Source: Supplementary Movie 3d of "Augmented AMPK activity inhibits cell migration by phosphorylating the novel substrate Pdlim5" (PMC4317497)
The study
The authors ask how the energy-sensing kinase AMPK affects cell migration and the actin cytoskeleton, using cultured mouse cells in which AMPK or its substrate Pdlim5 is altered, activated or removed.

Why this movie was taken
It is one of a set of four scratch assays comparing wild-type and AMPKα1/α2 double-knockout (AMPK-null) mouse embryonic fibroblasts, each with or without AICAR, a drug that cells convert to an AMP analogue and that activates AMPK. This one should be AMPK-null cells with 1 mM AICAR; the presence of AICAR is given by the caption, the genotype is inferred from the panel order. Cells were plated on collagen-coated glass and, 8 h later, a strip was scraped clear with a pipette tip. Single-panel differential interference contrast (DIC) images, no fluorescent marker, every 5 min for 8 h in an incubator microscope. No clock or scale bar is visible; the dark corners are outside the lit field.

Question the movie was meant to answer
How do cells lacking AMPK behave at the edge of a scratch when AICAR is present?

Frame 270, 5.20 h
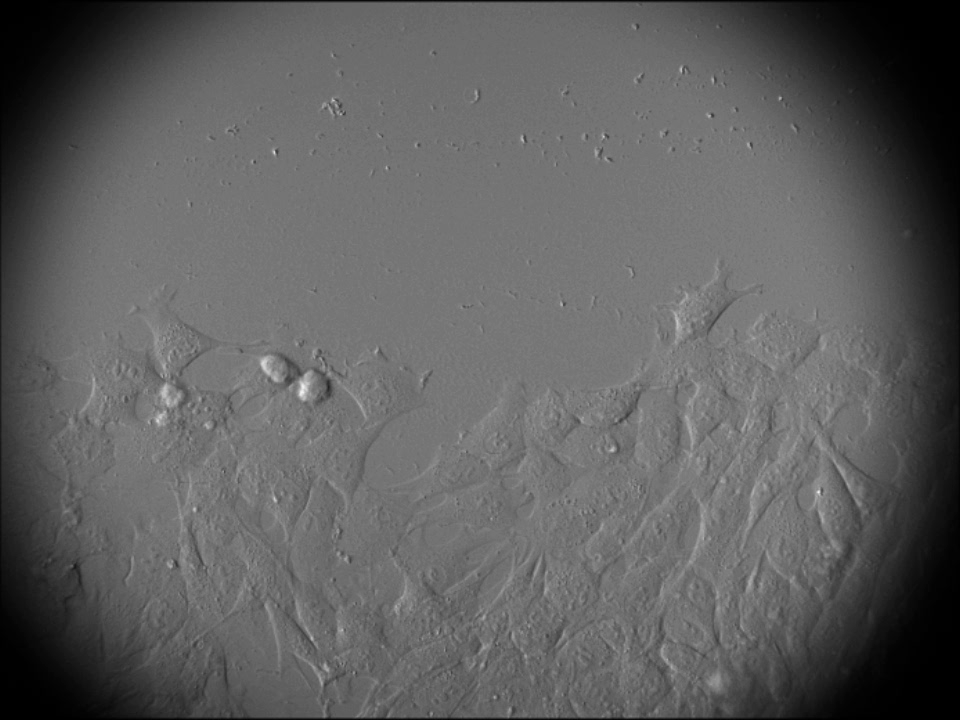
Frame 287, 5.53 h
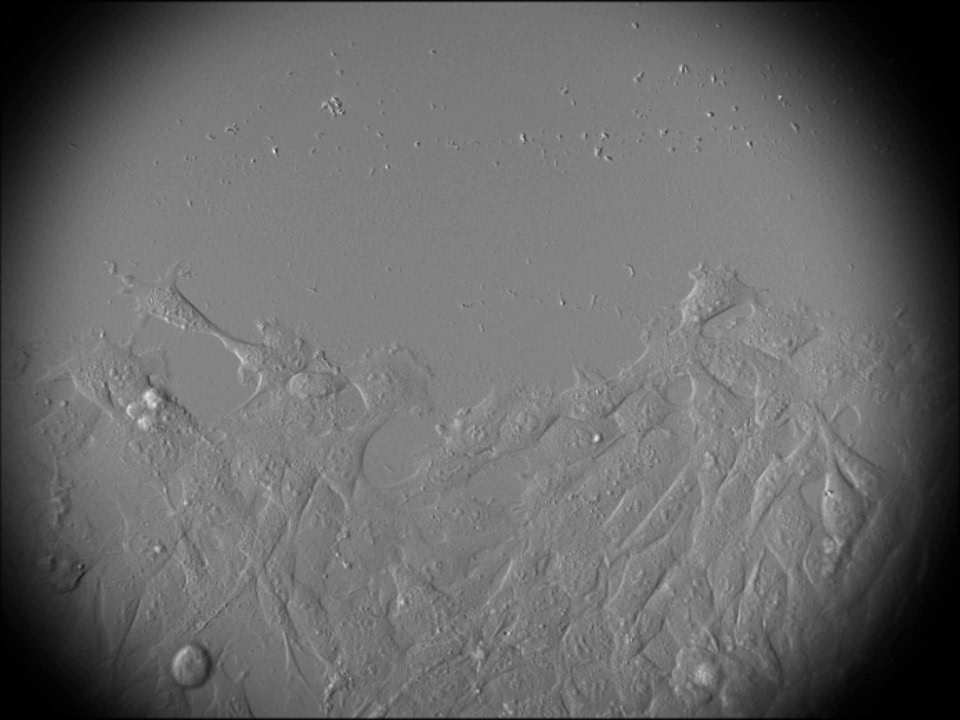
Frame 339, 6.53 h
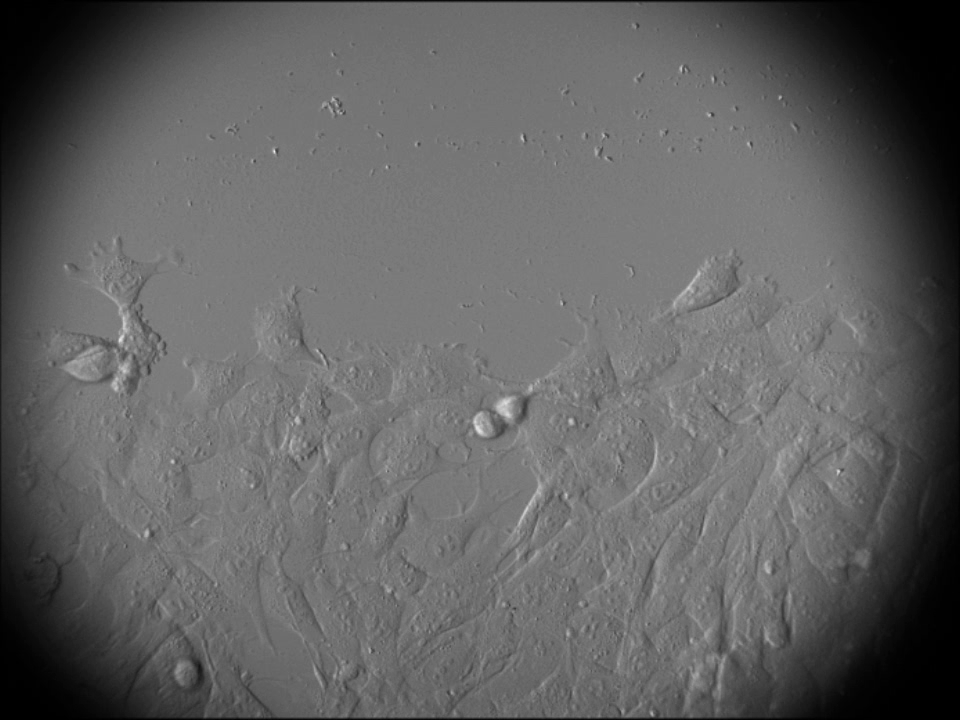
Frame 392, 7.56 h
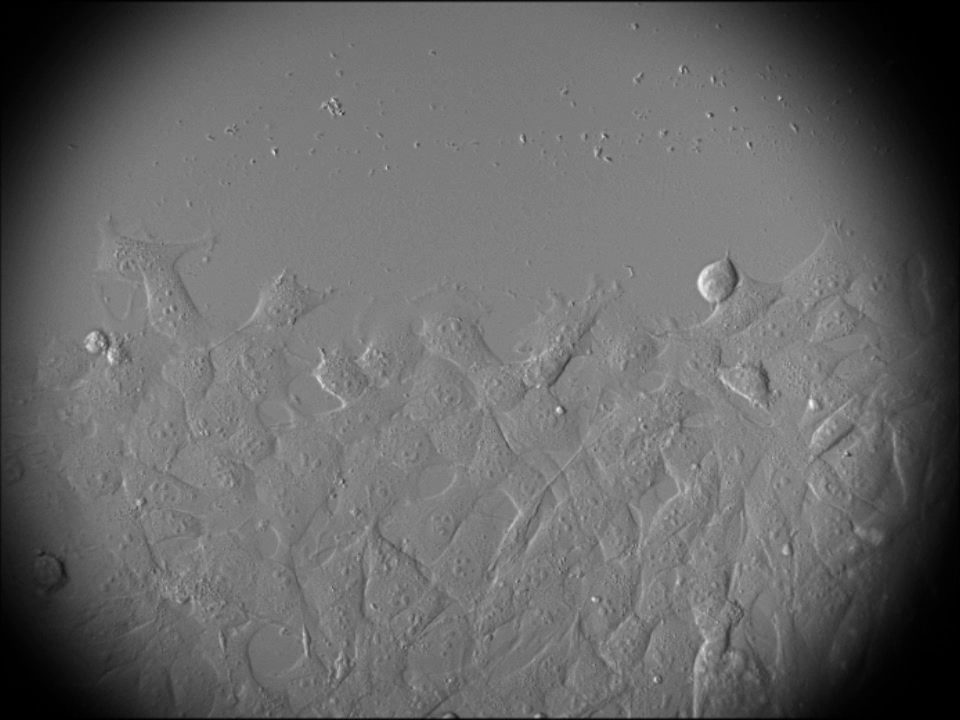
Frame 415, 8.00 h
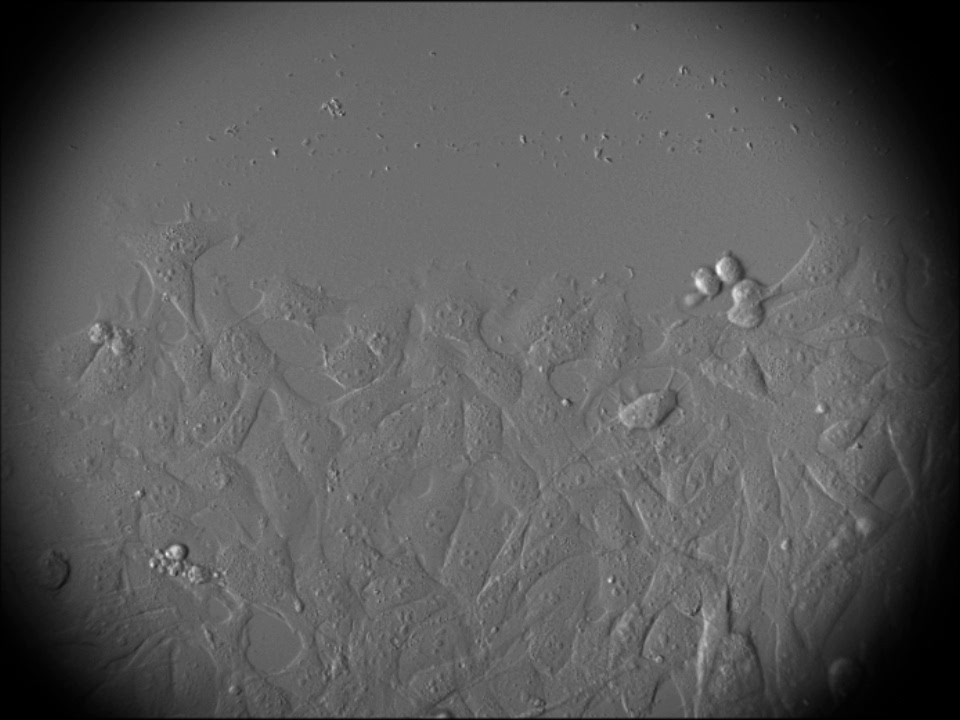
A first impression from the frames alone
A cell blebs violently right after touching the lead cell, recovers within about half an hour, and replaces the lead cell's old link to the sheet. Frames: a smooth thick body reaches the isolated lead cell at about 6.32-6.40 h and is a blebbed column by 6.43-6.53 h. Its blebs are gone by about 6.65 h, and it is broadly spread and bridging the bare space by 6.88 h. The lead cell's tail to the left-centre daughter releases in the same interval as the contraction, so the lead cell swaps one partner for another. Established: high cortical myosin tension can raise reversible blebs on living cells. Inference: the new contact, or the load transferred when the tail broke, may have triggered a contractility burst that was then reversed. Chance timing, an early death programme that was reversed, and one cell covering another are alternatives.

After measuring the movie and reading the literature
Crawling cell blebs, recovers, joins its leader
At the edge of a scratch, one mouse cell lost its hold on the sheet as it touched an isolated lead cell, drew up into a blistered column for about two pictures, then flattened again and became the lead cell's new link to the sheet.

At the left end of the scratch front, an isolated lead cell is tied to the sheet by one thin tail to a recently divided cell. Below it, a spread cell with a cluster of dark vacuoles, next to an apoptotic remnant, sends a lamella toward it. The first reader saw this cell bleb after touching the lead cell, recover and take over the link. That description holds for one cell, once, with corrections; the proposed triggers are not established.

The movie has only 72 distinct pictures, so the blebs rest on two. At f322 the cell is spread, short of the lead cell, its rear on the sheet. At f328 it touches the lead cell's tail base, but its own rear is already free; it is smooth and fairly flat, with no blebs. At f334 it is a contracted, heavily blebbed column and the lead tail is gone: tail contrast falls from 26.4 to 6.3, the background level. Texture on the cell jumps from the 31st to the 99.7th percentile, stays high at f339 and drops at f345. By f357 the cell, with the same vacuoles, bridges lead cell and sheet, and still does at the end.

What came out against each explanation matters. Contact: of three new contacts in this corner, violent blebs followed one. Loss of hold: this cell blebbed at both of its releases, one violent and one mild at f281 and judged by eye, but the lead cell released twice without a burst, its texture staying between the 45th and 81st percentile. So neither contact nor release is sufficient. Tail breakage shares one interval with bleb onset and cannot be ordered. A neighbour rounding for division also let go around then.

I still favour blebbing of a living cell during abrupt retraction, at about 55%, because the rear was free and the footprint shrinking before the blebs, and recovery took one or two pictures. Myosin tension and adhesion loss are inferred; they need fast imaging, reporters and laser cuts that these files cannot supply.

The top hits of a screen of the other three scratch movies held no equally violent recovering event, but it is too blunt to compare rates, so nothing ties this to AMPK or AICAR. The paper's passages, Fig. 4 and supplement text examined do not mention it. The nearest known result is the spreading-blebbing-retraction cycle of abLIM1-depleted RPE1 cells. What remains new is a single instance of a lead cell exchanging its tether through such an episode.

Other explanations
1. New contact triggers the burst (first reader). Count against: of 3 new contacts seen in this corner, violent blebs followed 1. A fine process of the left neighbour appears to reach the lead cell at picture 52, and the recovered cell meets the daughter at pictures 61-62; neither gave blebs. For: contact (f328) precedes blebs (f334), and contact-built tension is established in Drosophila haemocytes (PMC4398973). About 13%.
2. Load transferred when the lead cell's tail broke. Tail intact at f328, gone at f334, the same interval as bleb onset, so order is unresolved; the cell was already contracting at f328. Tail loss may be a consequence. About 8%.
3. Mitotic rounding of the left neighbour, which rounds during f322-334 and later divides, removed a side attachment. Compatible with the best explanation. About 8% as main cause.
4. Reversed early death, or an effect of the remnant. Recovery from profound blebbing exists, but in the cited work followed toxin removal, with recovery assessed after about 20 h (PMC10329692). Here it took 1-2 pictures with the drug unchanged. No death marker, so not excluded. About 5%.
5. Two different cells, one covering another: vacuoles and continuous position argue against it. About 1%.
6. Encoding, focus or drift artefact: drift below 1 px, neighbours stay sharp. Under 1%.
Remainder: unknown internal cause, about 10%.

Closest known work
PMC6056535 (passages opened), nearest: abLIM1-depleted RPE1 cells go through repeated spreading-blebbing-retraction cycles in spreading and migration, imaged every 6 min; controls bleb much less; blebbing is lost in confluent cells or on myosin inhibition. Same: reversible, tension-linked blebbing with retraction and respreading. Differs: gene knockdown, sparse cells, blebs arise during protrusion, no exchange of cell-cell links.
PMC6414319 (passages opened): dissociated cells, mouse embryonic fibroblasts included, bleb before attaching, then survive and spread. Differs: enzyme-detached cells, not a wound edge.
PMC4398973 (passages opened): colliding haemocytes build tension and recoil on separation. Differs: repulsion, and no bleb passage returned.
PMC10329692 (passages opened): neurons recover from profound blebbing after stressor removal. Differs: toxin-driven, slower.
PMC10881163 (passages opened): fibroblast rear retraction is irregular and abrupt; no bleb passage returned.
PMC6110746 and PMC4445457: search results only.
Left as new: one instance (n=1) in which a blebbing, recovering follower replaces a lead cell's earlier tether.

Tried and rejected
Measurements against my reading: the lead cell released twice without a bleb burst (0 of 2); texture did not rise in the earlier mild episode; the screen did not pick that episode out, so rates between genotypes or drug conditions cannot be compared. Measurement against the first reader's: 2 of 3 contacts gave no blebs. These counts come from one corner of one movie and are by eye.
Splicing, drift and focus checks: repeated pictures, no artefact behind the event. First texture track had misplaced centres and was redone. Screen of four scratch movies: top hits mostly divisions, floating debris and dying cells; in 3c a drifting object (pictures 37-52, upper field) was excluded. An early contracted cell in 3d (pictures 8-18) was followed by an apoptotic remnant at that place, so contraction does not guarantee recovery. Smooth muscle and fluorescence movies were not opened. Searches found no report of this exact sequence; older bleb literature is thinly covered.

